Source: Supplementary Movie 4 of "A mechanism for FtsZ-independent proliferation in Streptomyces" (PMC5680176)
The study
Streptomyces venezuelae is a bacterium that grows from its tips as branching filaments (hyphae) forming a mycelium. FtsZ is the tubulin-like protein that directs bacterial division, including cross-wall formation in hyphae. The authors deleted ftsZ and use time-lapse microscopy to study how mutant and wild-type mycelia grow and respond to damage.

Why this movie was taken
It follows the ΔftsZ mutant (example 1) in a home-made microfluidic device. Glycerol-stock material was broken up by pipetting, incubated in liquid medium for about one hour, then imaged in GYM medium. Narrow agarose channels (about 1 µm, vertical here) partly constrain the hyphae; branches can escape into the space between agar and glass. Single panel, bright field only; the medium contains the membrane dye FM4-64 (0.5 µg/ml), but its fluorescence is not shown. No lysozyme is mentioned for this movie. One image every 15 min, 69 frames, played at 7 frames per second. No clock or scale bar is visible in the frames supplied.

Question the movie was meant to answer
How do the mutant hyphae grow and change in appearance over time in the channels?

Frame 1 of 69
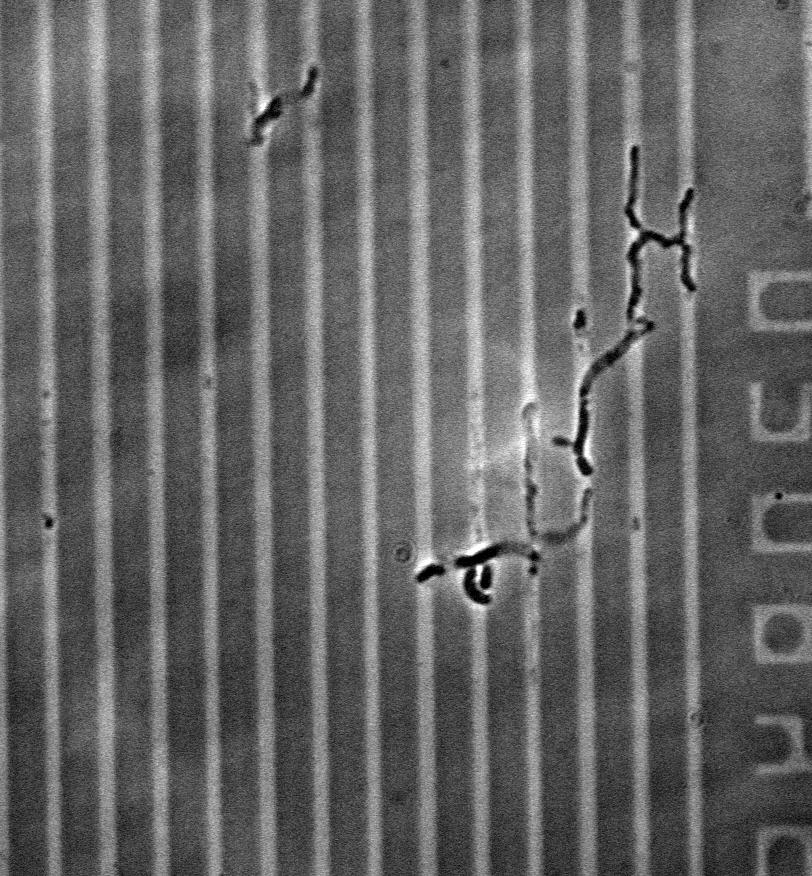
Streptomyces grows as hyphae that add new wall only at their tips, where the DivIVA-based polarisome directs peptidoglycan synthesis, and that branch by setting up new tips along older flanks. In the wild type, FtsZ builds occasional cross-walls, so a break should cost the mycelium only one compartment. Without FtsZ those walls are missing, and a wound could in principle drain a long stretch of shared cytoplasm. In S. coelicolor, an ftsZ deletion strain had no cross-walls but many cross-membranes [PMC4909990]. The movie asks whether this mutant, broken by pipetting, can still grow, and which parts of it stay alive.

The starting material is a patchwork. Bright-field contrast mainly reflects how densely material fills the hypha, though focus also contributes. One branched hypha lies dense and nearly continuous across several channels, and a smaller fragment sits apart from it. Lower down, a dense stub and a dense parent segment carrying two short branches adjoin pale, grainy stretches, which are probably hyphae that have lost cytoplasm and left their wall behind. Density alone does not mean life: in the FM4-64 view of this same field (Supplementary Movie 5), the long hypha, the stub and the parent segment are stained brightly and unevenly, probably because their membranes have failed, while the two short branches show thin, continuous membrane outlines. If those branches are alive on a dead parent, something closes them at the base.

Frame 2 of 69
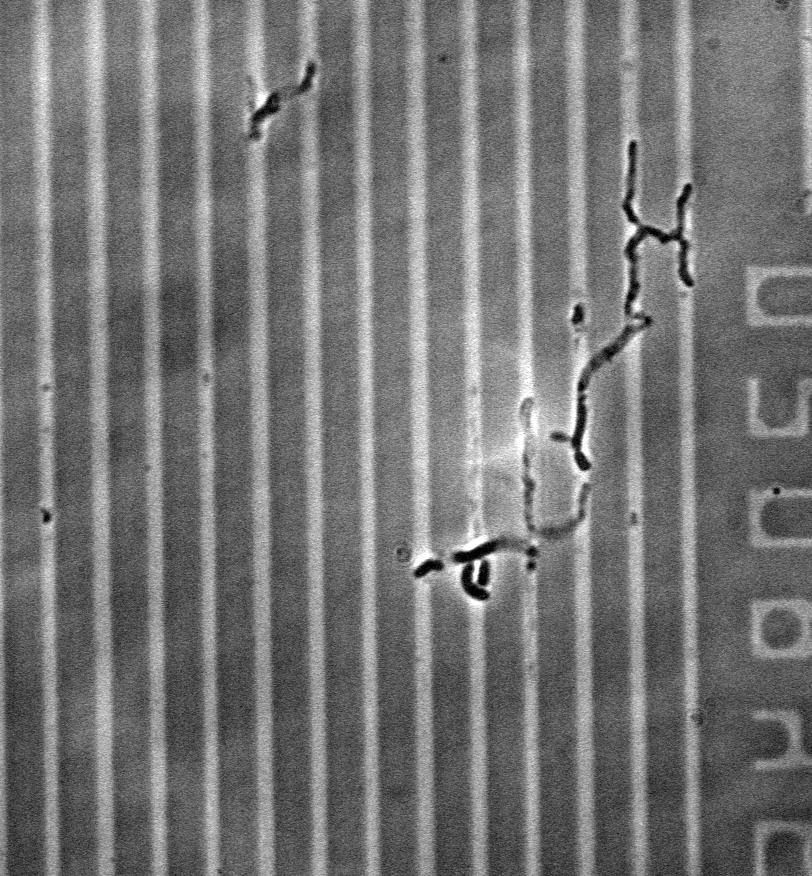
The mycelium did not visibly change in these 15 minutes: the tips and the short side branch keep their lengths relative to nearby branch points, once a small shift of the whole field is discounted. Streptomyces tips in full growth typically advance by several micrometres an hour, which should show over this interval in channels about 1 µm wide. The hyphae are therefore probably still in a lag after frozen storage and shearing, although extension too slow to resolve in one interval, or death of some segments, cannot be ruled out.

The dense segments also hold their contrast, and their boundaries with the pale stretches stay in place. No cytoplasm is seen draining from them, so the losses probably happened before imaging. That could mean closed ends, but coagulated contents in dead hyphae would stay put just as well, so this stability says little about sealing without FtsZ. Nothing has yet regrown into the pale stretches.

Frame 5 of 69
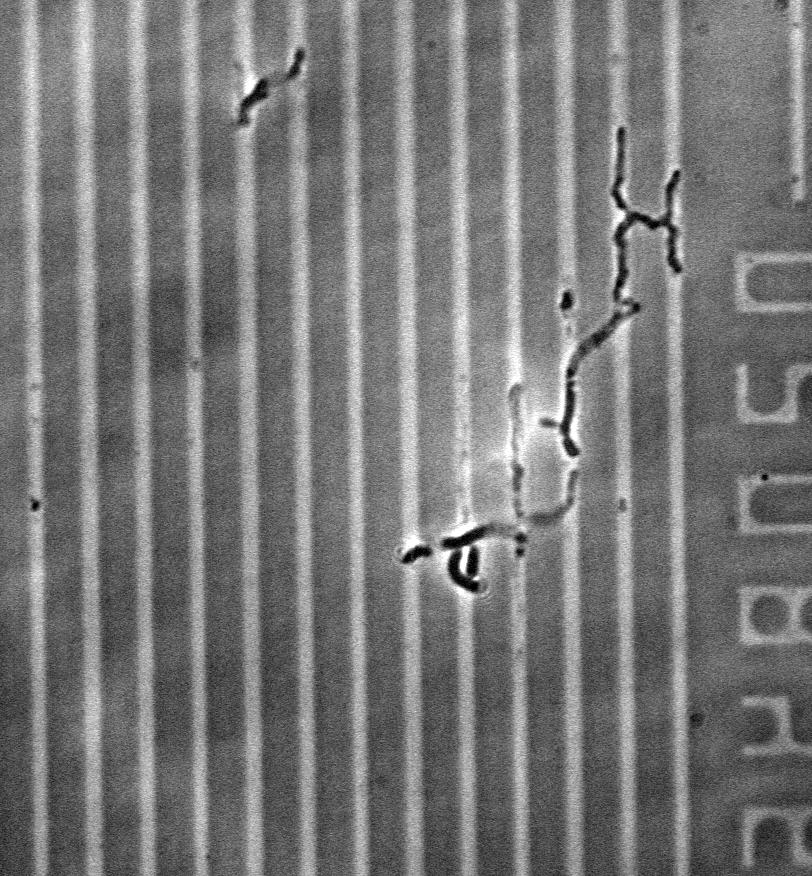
Most of the mycelium stays at a standstill one hour into the movie, but the thick curved branch is already extending slowly. Measured against the fixed parent segment, its end moves outward in small, one-directional steps, about 0.4 µm over these 45 minutes, and the shorter arm beside it lengthens too. That is roughly a tenth of full vegetative speed, so wall synthesis at these two tips is running but weak, probably while turgor, metabolism and active polarisomes are rebuilt after thawing and shearing. Focus change alone would not displace one end steadily outward while the parent stays still.

The tips of the long branched hypha and its side branch keep their lengths, so they are dormant or dead. The dense stub keeps its boundary with the pale stretch, which fits either a sealed end or dead, coagulated contents that cannot flow. The small ring that seems to approach the outermost stub stays fixed relative to the camera, so it should not be read as a vesicle or released cytoplasm.

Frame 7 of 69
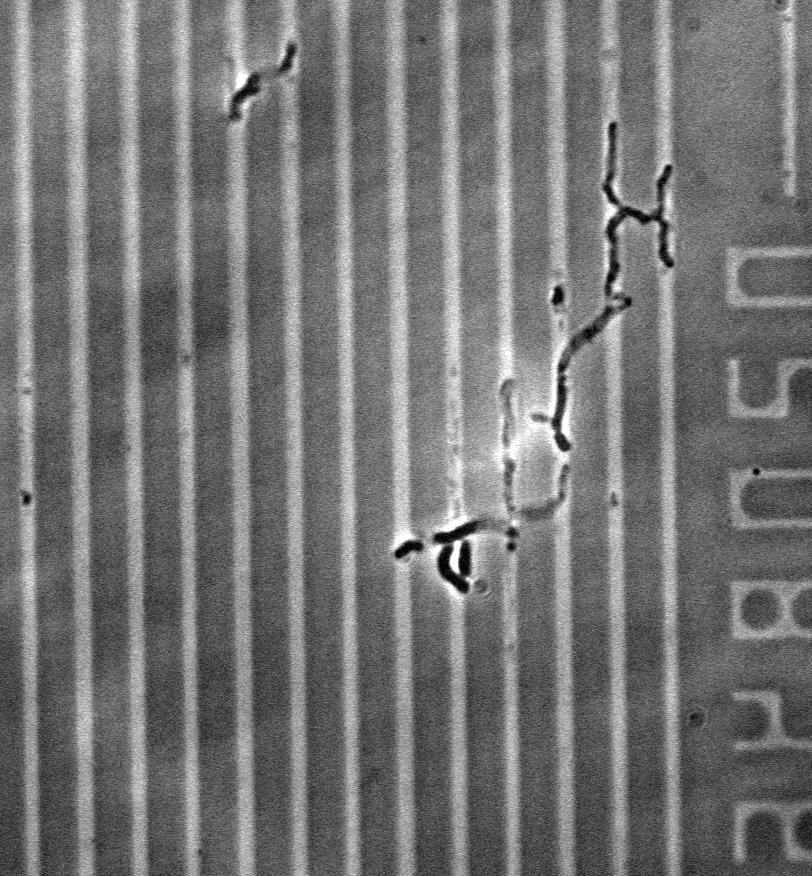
The thick curved branch and the shorter arm beside it keep extending, which makes slow tip growth the best reading of their earlier small steps. Relative to the parent segment, the curved branch gains about another 0.4 µm in 30 minutes, a little faster than before, and the shorter arm follows. The branch also straightens towards the channel, so part of its displacement is reorientation, but the simultaneous lengthening of both arms argues for new wall. Tips are therefore resuming wall synthesis well below full vegetative speed.

The branched dense hypha, its side branch and the outermost stub hold their length, so growth is confined to these two arms. Either only the arms are alive, or the other segments are cut off and still dormant. The pale stretches remain empty-looking, with no regrowth into them and no visible new loss of cytoplasm.

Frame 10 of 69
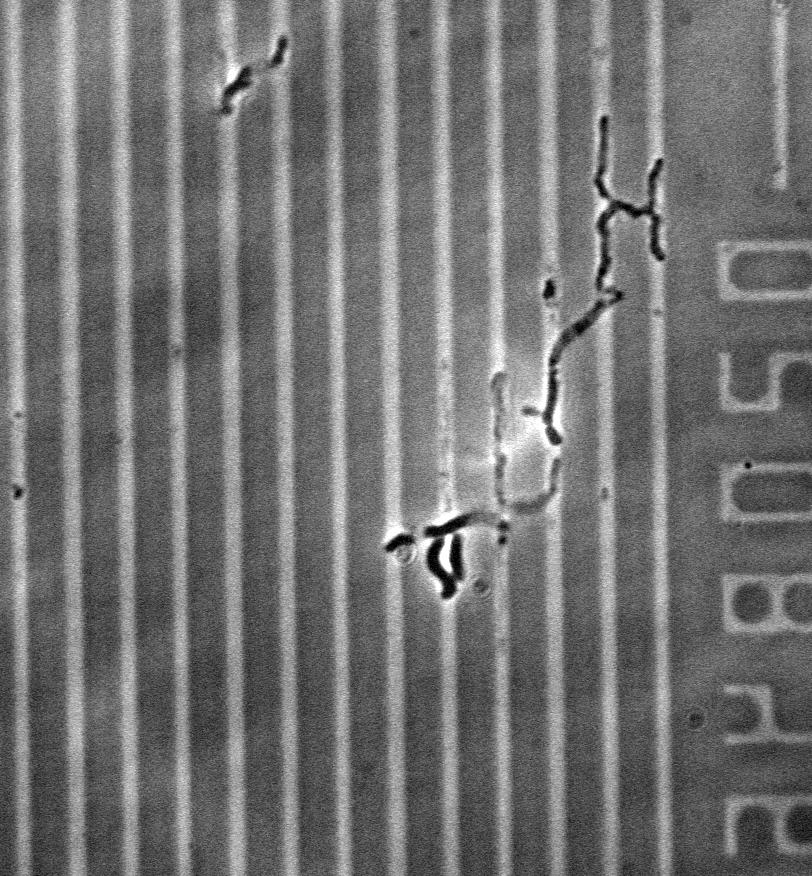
The two arms of the living pocket extend a little faster. Over 45 minutes the leading end moves about 0.7 µm away from the parent segment in even steps, roughly twice its pace in the first hour, and the shorter arm becomes clearly longer, which swinging or unbending alone would not explain. The ends now meet, and the leading tip turns along the channel, so some of its displacement is reorientation. The rate, about 1 µm an hour, is still well below full vegetative speed, so wall synthesis that was already running is gradually building up rather than switching on suddenly.

This pocket therefore appears alive and able to hold turgor without FtsZ, although it borders a pale, apparently emptied stretch. The longer branched hypha, its side branch and the outermost stub still do not extend, so dense contrast has not predicted which segments grow. The pale stretches stay unfilled. The ring beside the outermost stub keeps its camera position and is probably not a released vesicle.

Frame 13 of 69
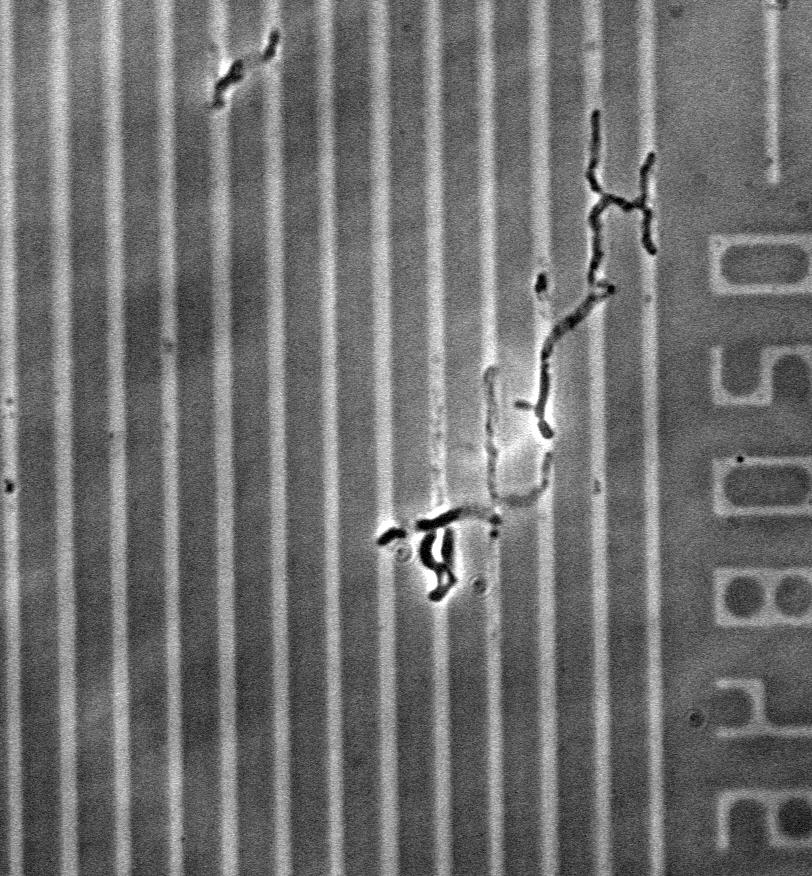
The two branches of the recovering pocket keep extending, so the faster tip growth seen at frame 10 is holding up. Relative to the dense hypha they hang from, the leading end has advanced about half a micrometre in 45 minutes, still slow for *Streptomyces*. Beyond the point where the branches met, a small gap has opened between two thinner strands by frame 12 and persists. The shorter arm probably bowed outward as it lengthened against its neighbour and then turned back along it. Which tip now leads, and whether the strands cross, is not resolved. New wall made within such a tight space could account for the bending, since turgor keeps pushing the tip forward even when its path is deflected.

The long branched hypha, its side branch and the outermost stub keep their lengths and contrast. Recovery therefore remains local, consistent with isolated segments, although uneven tip activity within a connected cytoplasm could look similar. The pale stretches show no clear refilling.

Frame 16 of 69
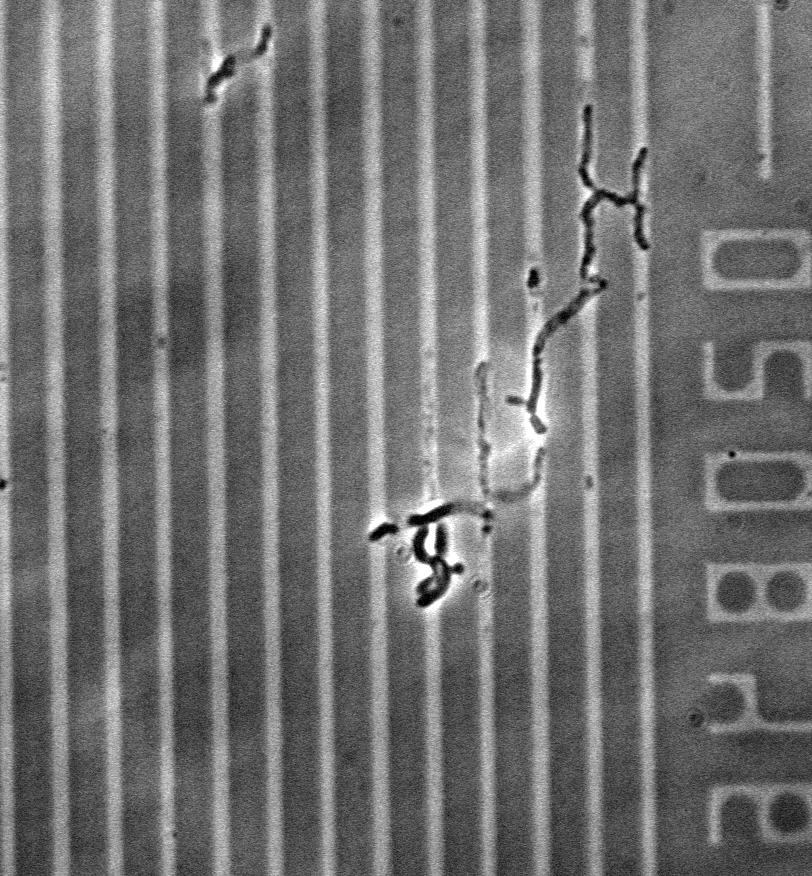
The recovering pocket has gone beyond restarting its existing tips and has probably established a new one. At the outer side of its bend, the corner seen at frame 13 sharpens by frame 14, becomes a short spike by frame 15 and now ends in a rounded knob, just under a micrometre in 45 minutes. Lateral branching needs a new DivIVA assembly, and in wild-type *Streptomyces* this tends to form on the convex side of bent hyphae. Alternatively, one of the two existing tips slid under its neighbour and emerged on the far side. Either way, the corner I explained as bowing of the shorter arm was more likely an early outgrowth.

The leading end also advances by about half a micrometre and broadens, with a second strand seemingly alongside it. Growth therefore now runs on several fronts from one small pocket without FtsZ.

The long branched hypha, its side branch, the outermost stub and the distant fragment do not extend, and the pale stretches stay empty-looking.

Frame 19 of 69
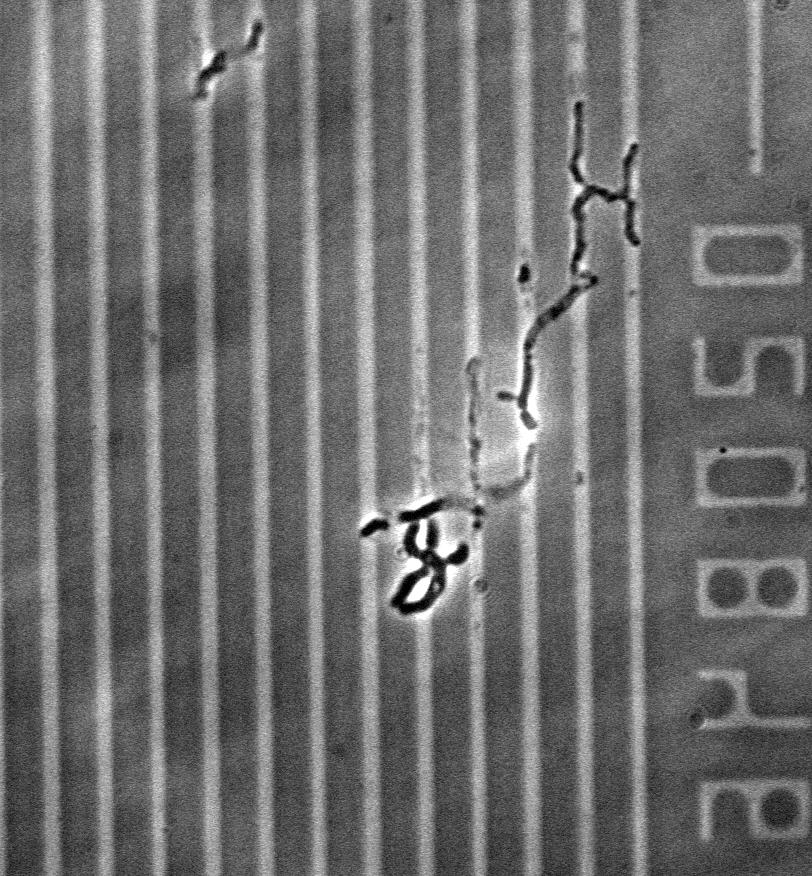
The recovering pocket is speeding up at both ends. Relative to the dense hypha it hangs from, the leading end advances about a micrometre in 45 minutes, roughly twice its earlier pace though still slow for *Streptomyces*, and it leaves the channel line sideways. The knob lengthens by a similar amount into a short, stout branch bent back toward the parent hypha, so an active tip is building wall there.

Beyond the crossing, the strands part steadily into an open loop. Two arms enter the crossing and three strands leave it, which suggests at least one true branch, unless one hypha has curled back on itself. The widening means wall already laid down is being displaced. Probably, strands held at the crossing and touching at their ends buckle apart as they lengthen; some growth along the flanks is possible but unproven.

Elsewhere the dense hyphae still do not extend, and the pale stretches stay empty-looking, so growth remains confined to this one pocket.

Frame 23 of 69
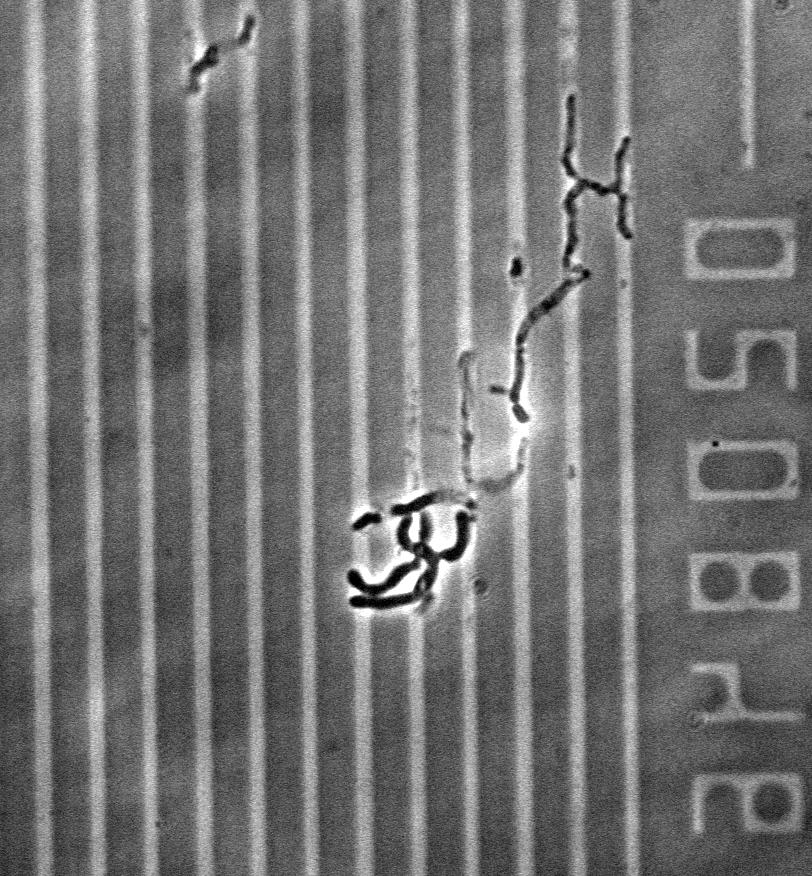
The recovering pocket now drives at least three separate tips. The closed end of the loop resolves by frame 21 into two tips lying close together. Both run sideways across the channel wall to the neighbouring channel, probably between agar and glass, and the upper one then curls away from its partner. The knob has become a full branch, turning back along the next channel almost to the beaded remnant beside the pale stretch. Each tip gains roughly 2 µm in the hour, faster than before, so wall synthesis and turgor are still building up. Three free ends rule out the curled-back single hypha I allowed at frame 19 and strengthen the case for true branching.

At the outer bend of the lower strand, a faint nub appears by frame 22 and grows slightly, probably another new tip on a convex flank, though it could be a strand out of focus.

Elsewhere the dense hyphae remain idle, and no pale stretch refills. Without FtsZ, this pocket still supports polar growth and branching beside emptied hyphae.

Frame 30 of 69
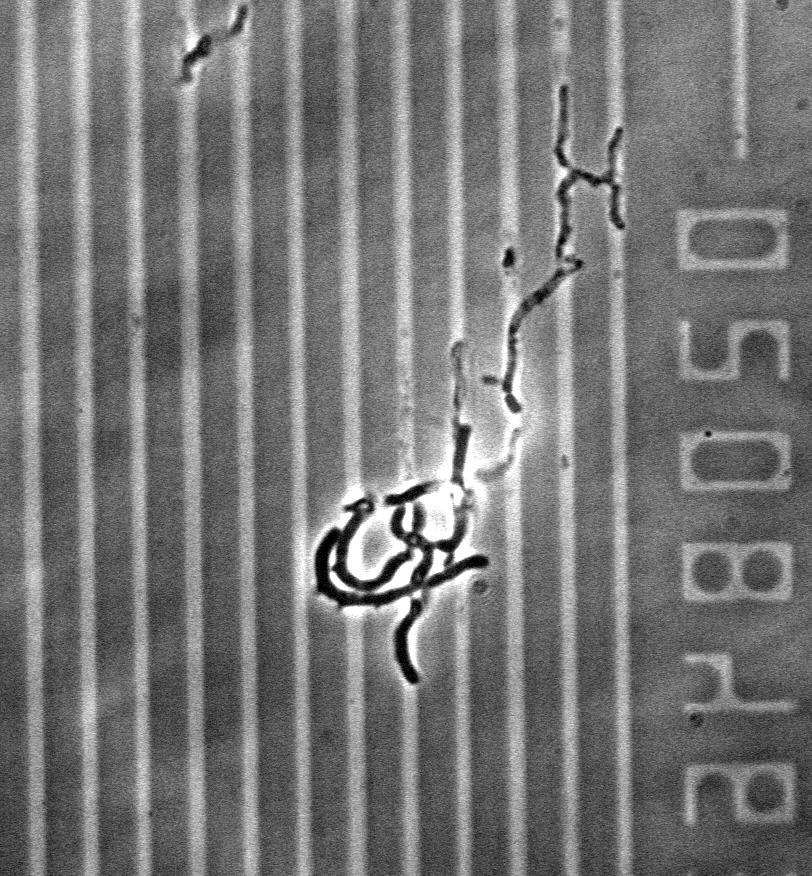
The recovering pocket has become a fast-growing branched mycelium, with wall synthesis now running at about 2-3 µm an hour per tip, near ordinary vegetative rates. The faint nub at the lower bend is confirmed as a branch: it emerges slightly out of focus, then sharpens, swings into the channel and reaches several micrometres. From the same region another tip extends the opposite way along the lower strand's line. The paired tips curl back side by side, and small spikes on the outer one's convex flank are probably further branch sites. By frame 29 the inner curled tip runs into the old dense stub, and by frame 30 it overlaps it and shifts it slightly, so the advancing tip has enough turgor behind it to push an obstacle.

The knob's branch has crossed the beaded remnant and now runs along the pale stretch's track. It may be growing beside the old wall or inside it; intrahyphal growth through emptied hyphae is known in *Streptomyces*, but the two look alike here. Either way the dense contents come from a new tip, not revival of the old segment.

That branch's base and the inner curled tip look paler where they cross old material. This is more likely focus, as strands pass over or under it, than loss of contents, because the growth beyond continues. The long branched hypha remains idle.

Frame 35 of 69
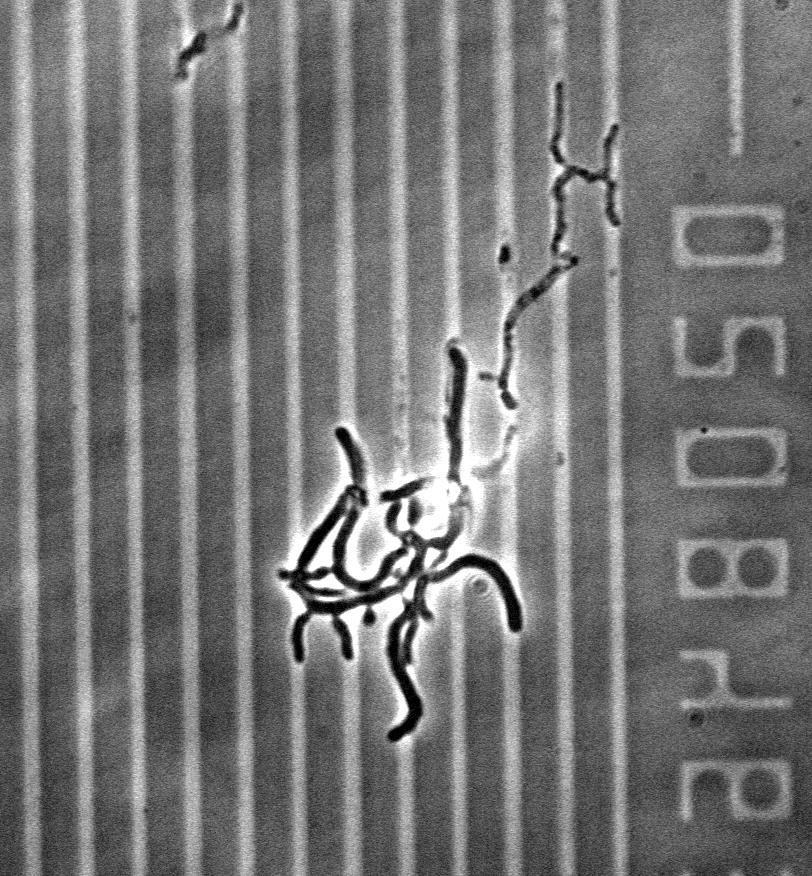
The living pocket is now expanding by multiplying its tips, the pattern that makes mycelial growth accelerate. Its established outer tips each advance roughly 4-5 µm in these 75 minutes, while the convex flank of the curl sends out two branches where spikes stood at frame 30, then further nubs. The spikes were therefore true branch sites. Probably, new DivIVA assemblies are being set up as the enlarged cytoplasm supplies more material. A strand beside the lower hypha and another across the curl are probably branches too.

The inner curled tip gets past the old stub: it appears blurred on the far side at frame 31, sharpens by frame 32 and runs on along the channel at full speed. It is the same tip continuing over or under the obstacle, which it has pushed and turned, so neither loss of contents nor a new branch is needed to explain it. The branch along the pale stretch also stays dense and nearly reaches that stretch's old end. Its slight offset from the pale track favours growth beside the old wall, though not conclusively.

The long branched hypha remains idle after 8.5 hours, making death or deep dormancy likelier. Without FtsZ, one small survivor is enough to rebuild a mycelium.

